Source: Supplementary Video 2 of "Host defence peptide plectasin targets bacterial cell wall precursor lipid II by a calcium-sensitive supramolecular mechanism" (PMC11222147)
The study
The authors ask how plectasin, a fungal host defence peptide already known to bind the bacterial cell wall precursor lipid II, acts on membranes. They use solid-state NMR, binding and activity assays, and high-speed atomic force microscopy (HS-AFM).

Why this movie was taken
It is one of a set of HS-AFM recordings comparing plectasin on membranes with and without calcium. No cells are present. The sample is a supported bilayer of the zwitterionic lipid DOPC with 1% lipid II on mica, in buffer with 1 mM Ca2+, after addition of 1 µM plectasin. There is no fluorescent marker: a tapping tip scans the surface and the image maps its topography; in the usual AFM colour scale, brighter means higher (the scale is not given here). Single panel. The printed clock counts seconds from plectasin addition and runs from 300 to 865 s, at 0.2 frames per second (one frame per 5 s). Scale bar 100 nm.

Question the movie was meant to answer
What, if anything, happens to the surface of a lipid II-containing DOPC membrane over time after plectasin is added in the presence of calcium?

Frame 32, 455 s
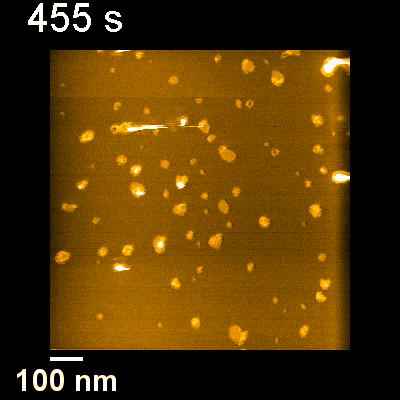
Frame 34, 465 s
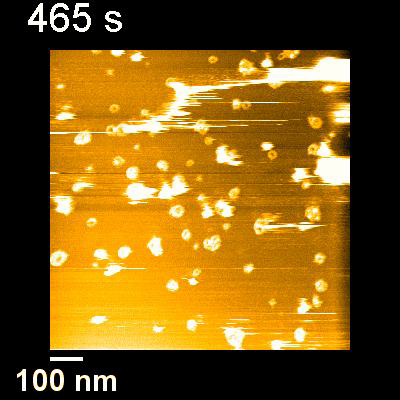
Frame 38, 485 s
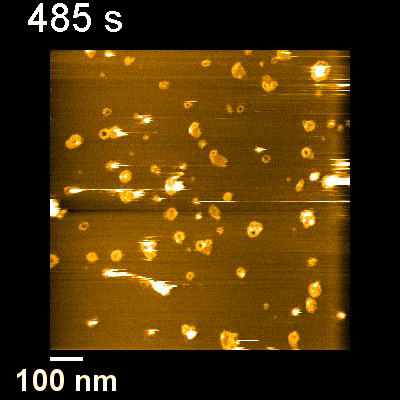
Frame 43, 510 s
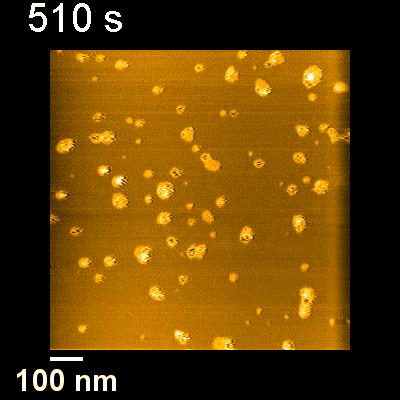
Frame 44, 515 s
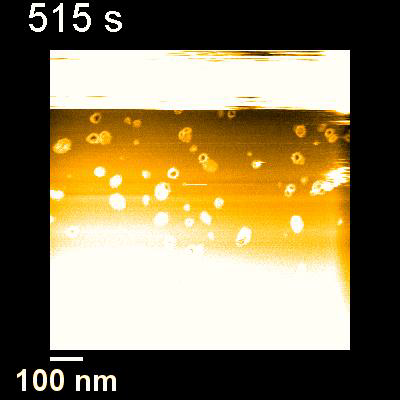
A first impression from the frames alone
New material gathers around low centres, including ring-like lobes that sprout from older plateaus. Seen: from 455 s growing clusters acquire low centres, and new lobes on older islands often first appear as rings (large smooth plateau from 455 s; rounded island left of the central group from about 550 s). Several centres look lower than the surrounding bilayer at 515-540 s. Simple edge accretion would extend a plateau without making a gap. Inference: assemblies may form along the rim of a small bilayer defect, or assembly may pull lipid from an enclosed patch and thin it. Tip undershoot could exaggerate the depth, so this is not evidence of a pore.

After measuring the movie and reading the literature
Rimmed pits form where plectasin clusters grow
With calcium present, some growing plectasin clusters on a lipid II membrane show low centres with raised rims, which the paper already marks as holes or pores; whether the pit or the cluster comes first differs between sites, and its cause is untested.

What cannot be tested comes first: the movie has one scan direction, one force, no height scale and no image before plectasin. It cannot show that a pit is a through-hole or was there before the peptide.

Plectasin binds lipid II and assembles on membranes. Here, on DOPC with calcium, raised clusters grow and some gain low centres. Enclosed pits number 0-2 per frame up to 505 s and 6-8 at 525-565 s. At 525-550 s, 2-3 per frame are lower than the darkest 0.1% of open bilayer; at 510, 555 and 565 s and in the listed frames from 595 s none are. Of 12 selected ring sites, 5 have mean centres below bilayer at 525 s, 3 at 545 s and 1 at 580 s. Most rings are therefore low relative to their rims, not clearly below the membrane. The dip beside solid islands is at most 7.5 units, against 43-65 in the deepest pits, so undershoot is unlikely to make the deep ones; shallow pits remain open.

The order is mixed. By eye, 5 of 12 sites start as faint rings or dots with low centres, 4 are solid until about 460 s, 1 is a new lobe that becomes a ring, and 2 are unclear. 'Material gathers around low centres' thus fits at most 5 of 12, and 'new lobes often appear as rings' rests on one clear case. The pit count also rises soon after disturbed scanning at 465-485 s, which may set part of the timing.

In 0 of 4 other movies did sampled frames show new rimmed pits in intact bilayer, but none repeats this condition. Raised strands along existing edges in Videos 3 and 4 make edge decoration plausible.

The source paper already reports the core: it states pore formation in this movie and arrows these same rings in Extended Data Fig. 7B, including the plateau lobe. Extended Data Fig. 8 shows DOPC plus lipid II vesicles leaking with calcium and hardly when PG or PE is added. The authors consider pores very unlikely to be physiological. By eye, two panel times in Extended Data Fig. 7B do not match the movie clock.

Rimmed holes are known elsewhere: daptomycin humps encircle dimples and Pep-1 enlarges existing pits into rimmed holes. Only the mixed order is left as new, and it is weak.

Verdict: rimmed low centres are there, a few read below the bilayer for about 30 s, the defect-rim mechanism is untested and contradicted at 4 of 12 sites, and the main result is already published by the authors.

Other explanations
R1. Tip or feedback change at 465-485 s reveals or makes pits. For: streaked frames; island area 2858 px (440 s) to 4427 px (460 s); pits common only from 510 s; a 425 s frame between disturbances shows dark dots at ring sites with little rim. Against: faint rings exist before it; 2 of 2 smooth plateaus followed keep their height and stay unpitted at 525-600 s; vesicle leakage is independent of AFM. 40% as a contributor to timing, 12% as the whole cause.
R2. Undershoot alone: the dip beside solid islands is 6-10 times smaller than the deep pits, but the shallow pits and the inside of rings were not tested. 8% for the deep pits; cannot be excluded for the shallow ones.
R3. Assembly thins an enclosed patch, as teixobactin sheets settle ~0.5 nm below the surface. Fits the 4 solid-first sites and the modest depth; not tested. 25%.
R4. Defects already present collect plectasin. For: ringed pits at 300-345 s, edge decoration in Videos 3-4. Against: plectasin had been present for 300 s, no earlier image. 30%.
R3 and R4 are sub-mechanisms; percentages are not exclusive.

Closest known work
Nearest: PMC11222147 (source; opened): the same holes, arrowed, plus leakage. Left as new: only the mixed order of pit and island, from 12 selected sites in one movie.
PMC7725780, daptomycin HS-AFM (passages opened): a hump embraces a dimple, making a ring 2 nm above the membrane that becomes a toroidal pore; different drug, POPG.
PMC12735085, Pep-1 (passages opened): holes often originate from pre-existing pits, rims 0.9 ± 0.4 nm; different peptide and lipid. Closest to the defect-rim idea.
PMC9365693, teixobactin (passages opened): lipid II sheets sink ~0.5 nm and thin the membrane; sheets, not rimmed pits.
PMC13139365, NZ2114 (passages opened): HS-AFM on DOPC/DOPG; no pores mentioned in passages read.

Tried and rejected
My first version said 3-5 pits per frame are clearly below bilayer; recounting a check gives 2-3, only at 525-550 s. Closing of pits was dropped as a claim: at most 2 of 12 (I fades, J appears solid at 745 s), by eye, with the tracker unreliable after drift. Conversion of the depth to nanometres was dropped: no height scale. Registration from 300-345 s to 380 s failed, so early rings cannot be matched to later ones. Backward tracking failed at F, G, H, L; order comes from the montage. The undershoot test first crashed and was rerun. Videos 6 and 7 were not inspected. Figure timing was matched by eye only. No tool calls remained for the check, so no new test was run.

